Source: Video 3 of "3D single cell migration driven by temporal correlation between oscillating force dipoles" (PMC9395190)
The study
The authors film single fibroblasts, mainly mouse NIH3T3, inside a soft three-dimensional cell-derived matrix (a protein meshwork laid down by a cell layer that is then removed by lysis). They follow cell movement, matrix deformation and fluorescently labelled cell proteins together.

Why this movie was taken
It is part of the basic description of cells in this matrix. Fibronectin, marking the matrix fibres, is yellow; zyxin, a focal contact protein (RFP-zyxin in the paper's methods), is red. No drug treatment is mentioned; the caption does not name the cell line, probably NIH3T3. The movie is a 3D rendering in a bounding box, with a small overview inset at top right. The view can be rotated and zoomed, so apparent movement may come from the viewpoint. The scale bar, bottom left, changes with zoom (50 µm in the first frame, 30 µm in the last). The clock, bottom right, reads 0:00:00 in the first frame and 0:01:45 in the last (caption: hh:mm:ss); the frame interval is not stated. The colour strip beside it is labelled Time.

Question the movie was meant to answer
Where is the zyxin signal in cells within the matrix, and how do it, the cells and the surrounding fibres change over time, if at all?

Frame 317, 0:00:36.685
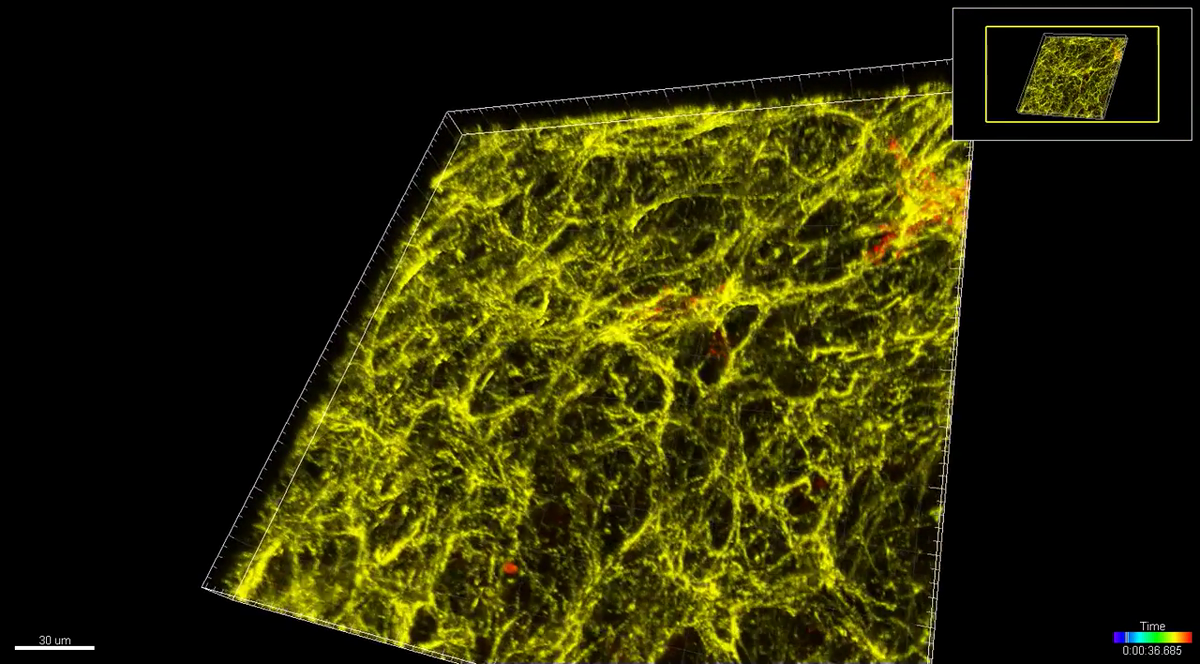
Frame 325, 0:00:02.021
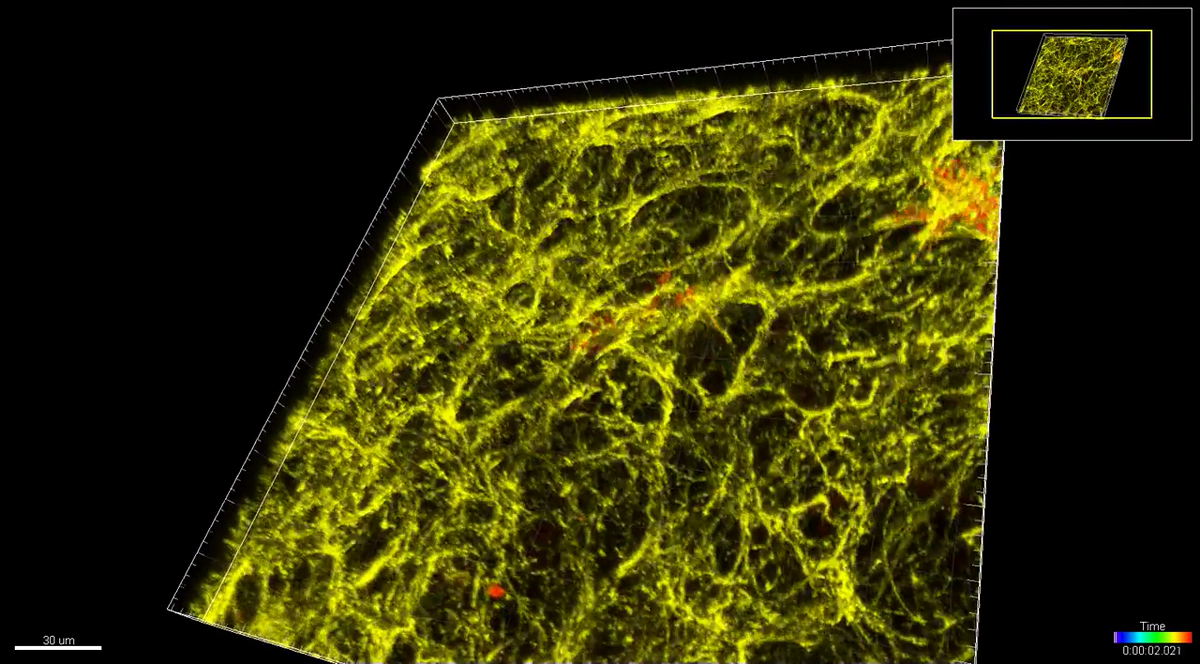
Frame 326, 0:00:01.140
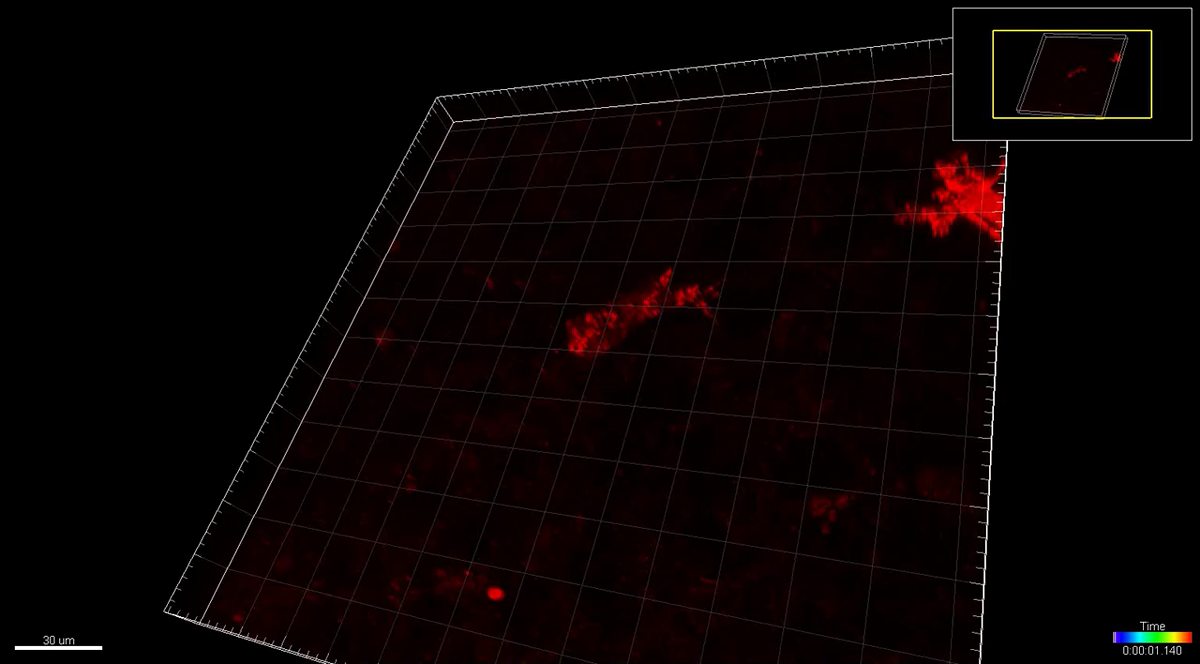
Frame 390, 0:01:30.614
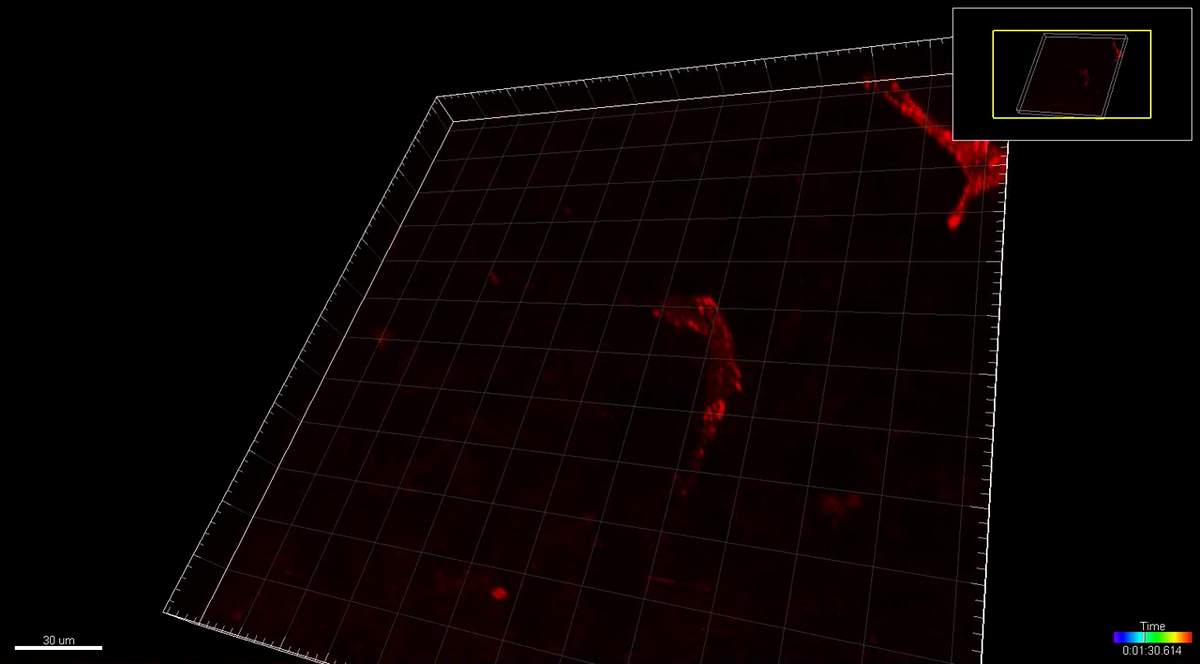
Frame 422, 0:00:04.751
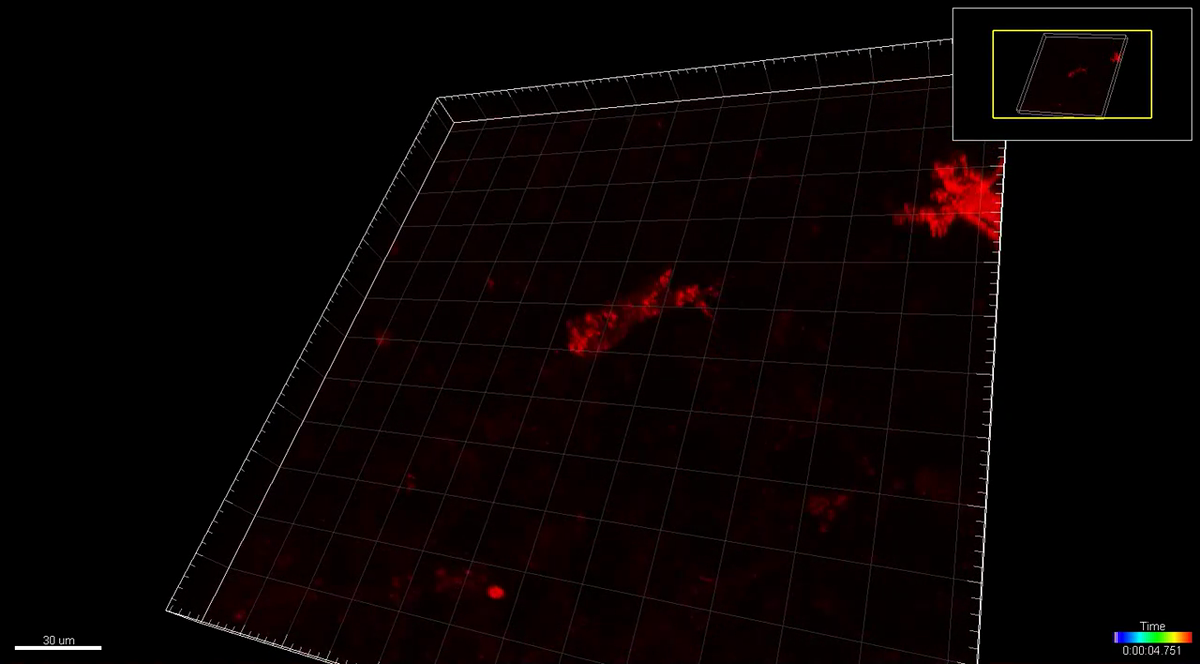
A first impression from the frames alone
The two cells both give up the processes that face each other and then move apart without visible contact. Seen: the central cell's losing prong and the edge cell's inward arm point toward one another across a gap of roughly 50 µm along the same general fibre tract. The prong shrinks by about 1:00. The edge arm thins after about 0:46 and ends as a stub after about 1:18. Each cell then extends in another direction. Established: fibroblasts can strain fibrous matrix well beyond their own length, and contact inhibition of locomotion is normally triggered by touch. Inference: a tug-of-war through the shared tract might make both facing processes fail, a contact-free form of repulsion. With one pair of cells, coincidence is a serious alternative.

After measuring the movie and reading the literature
Two neighbouring fibroblasts each drop a side process
In the one pair filmed, two fibroblasts in a soft protein mesh both lost the processes lying nearest each other, but they also lost processes pointing elsewhere and the central cell did not move away during that time, so ordinary protrusion turnover explains it better than repulsion at a distance.

This is one pair of cells, so it cannot test a cause. The needed comparison, facing against non-facing processes over many pairs, is not possible here.

The first reader saw two fibroblasts give up the processes facing each other and suggested a tug-of-war through a shared fibronectin tract. I corrected the perspective with the 20 µm grid drawn under the cells and measured again.

The retractions are real: 2 of 2 facing processes shorten. The gap between the zyxin-labelled cells falls from 63 to 47 µm by clock 0:47, then widens to 85 µm by 1:42, with no visible touch. The edge cell's arm grows back briefly near 1:37. Clock seconds are probably minutes (inference).

The cells are not seen to move apart in that window. The central cell's zyxin centroid comes about 23 µm closer to a fixed point at the edge cell and stays there. The border cuts the edge cell, so its motion is unknown. Losses are not confined to facing processes: by eye, 2 of 4 others go within the window, and the edge cell's upper arm goes later, making 3 of 4. Two of two against two of four proves nothing either way.

The matrix evidence is mixed. Over its 46 µm the tract first shortens by up to 0.9 µm, then lengthens to +0.7 µm. That is a 1.6 µm rise between 0:30 and 0:55, just as the prong fails, and it counts against my reading. Control regions of similar or shorter span varied by about 0.3-1.1 µm and longer ones by 2-3 µm, at sparse times and with 0.5 µm steps. The tract also shifted about 1 µm towards the edge cell, but two off-tract regions shifted by 1-2 µm. Weak coupling is possible; that it caused retraction is untested.

Forked cells drop branches without a visible partner in 2 of 3 other movies, videos 1 and 7. The paper cites this movie for growth and detachment of adhesions at both cell ends. The zyxin figure shows a single cell, as do the cell panels of Figure 1. The nearest paper opened shows fibroblasts in cell-derived matrix settling on one or two dominant protrusions; another shows mechanical coupling of 3T3 pairs in fibrin.

My reading is ordinary protrusion turnover in two cells that happen to be neighbours (about 80%, inferred). Touch by an unlabelled process or cell is about 8%, and contact-free repulsion about 7%.

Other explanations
1. Contact-free repulsion by tug-of-war through the tract (about 7%). For: visible tract between the two ends; tract points shift together by about 1-1.5 µm towards the edge cell by 0:40, while lower-right controls stay within 0.5 µm; tract lengthens 1.6 µm over 0:30-0:55. Against: net stretch over the starting length is only 0.7 µm; upper-left area and loop shift by 1-2 µm off the tract; losses are not confined to facing processes; the central cell approaches during 0:00-0:51.
2. Touch through a thin process not marked by zyxin, or an unlabelled third cell (about 8%). For: cells are transfected, so unlabelled neighbours are possible; zyxin marks thin membrane poorly (established). Against: nothing seen; no membrane or phase image exists to test it.
3. Diffusible repellent (about 3%). No evidence; untested.
4. Viewpoint or rendering artefact (about 2%). Camera drifts in the red pass, but rectification leaves the retractions in place.

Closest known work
Nearest opened: PMC4179493 (passages): in cell-derived matrix, fibroblasts focus active Rac1 in one or two dominant protrusions, and off-axial protrusion is suppressed. Same: branch choice in this type of matrix. Differs: molecular, single cells. Left as new: only the coincidence in one pair.
PMC10400639 (opened, passages): NIH/3T3 pairs in fibrin (example 117 µm apart) couple mechanically through the matrix. Same cell type and similar distance; no mutual protrusion loss in the passages read.
PMC9395190 (source, opened by passages): same movie; competing protrusion and retraction at both ends; no pairs.
PMC6478854 (abstract only): contracting fibroblasts attract remote macrophages; opposite sign.
PMC8077938 (abstract only): model of interaction through substrate deformation.
PMC4398973, PMC4552721, PMC5988567 (abstracts only): contact inhibition of locomotion after collision.
No paper among my 7 title/abstract searches reports contact-free paired protrusion loss along a shared tract.

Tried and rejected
Dense optical flow gave large vectors inside dark pores and drift, so I used template matching with far-field drift removal. Matching at the central-cell rear lost lock (correlation below 0.4) and was discarded, so matrix strain under the cell body is not measured. My first draft said that the tract did not stretch beforehand; re-reading a check showed a 1.6 µm rise from its shortest length, so that claim was withdrawn. Red pixel counts in the late pass are coarse; only the pictures were used. Side views were too oblique to give each process a depth. A rise in centroid distance was looked for and not found.

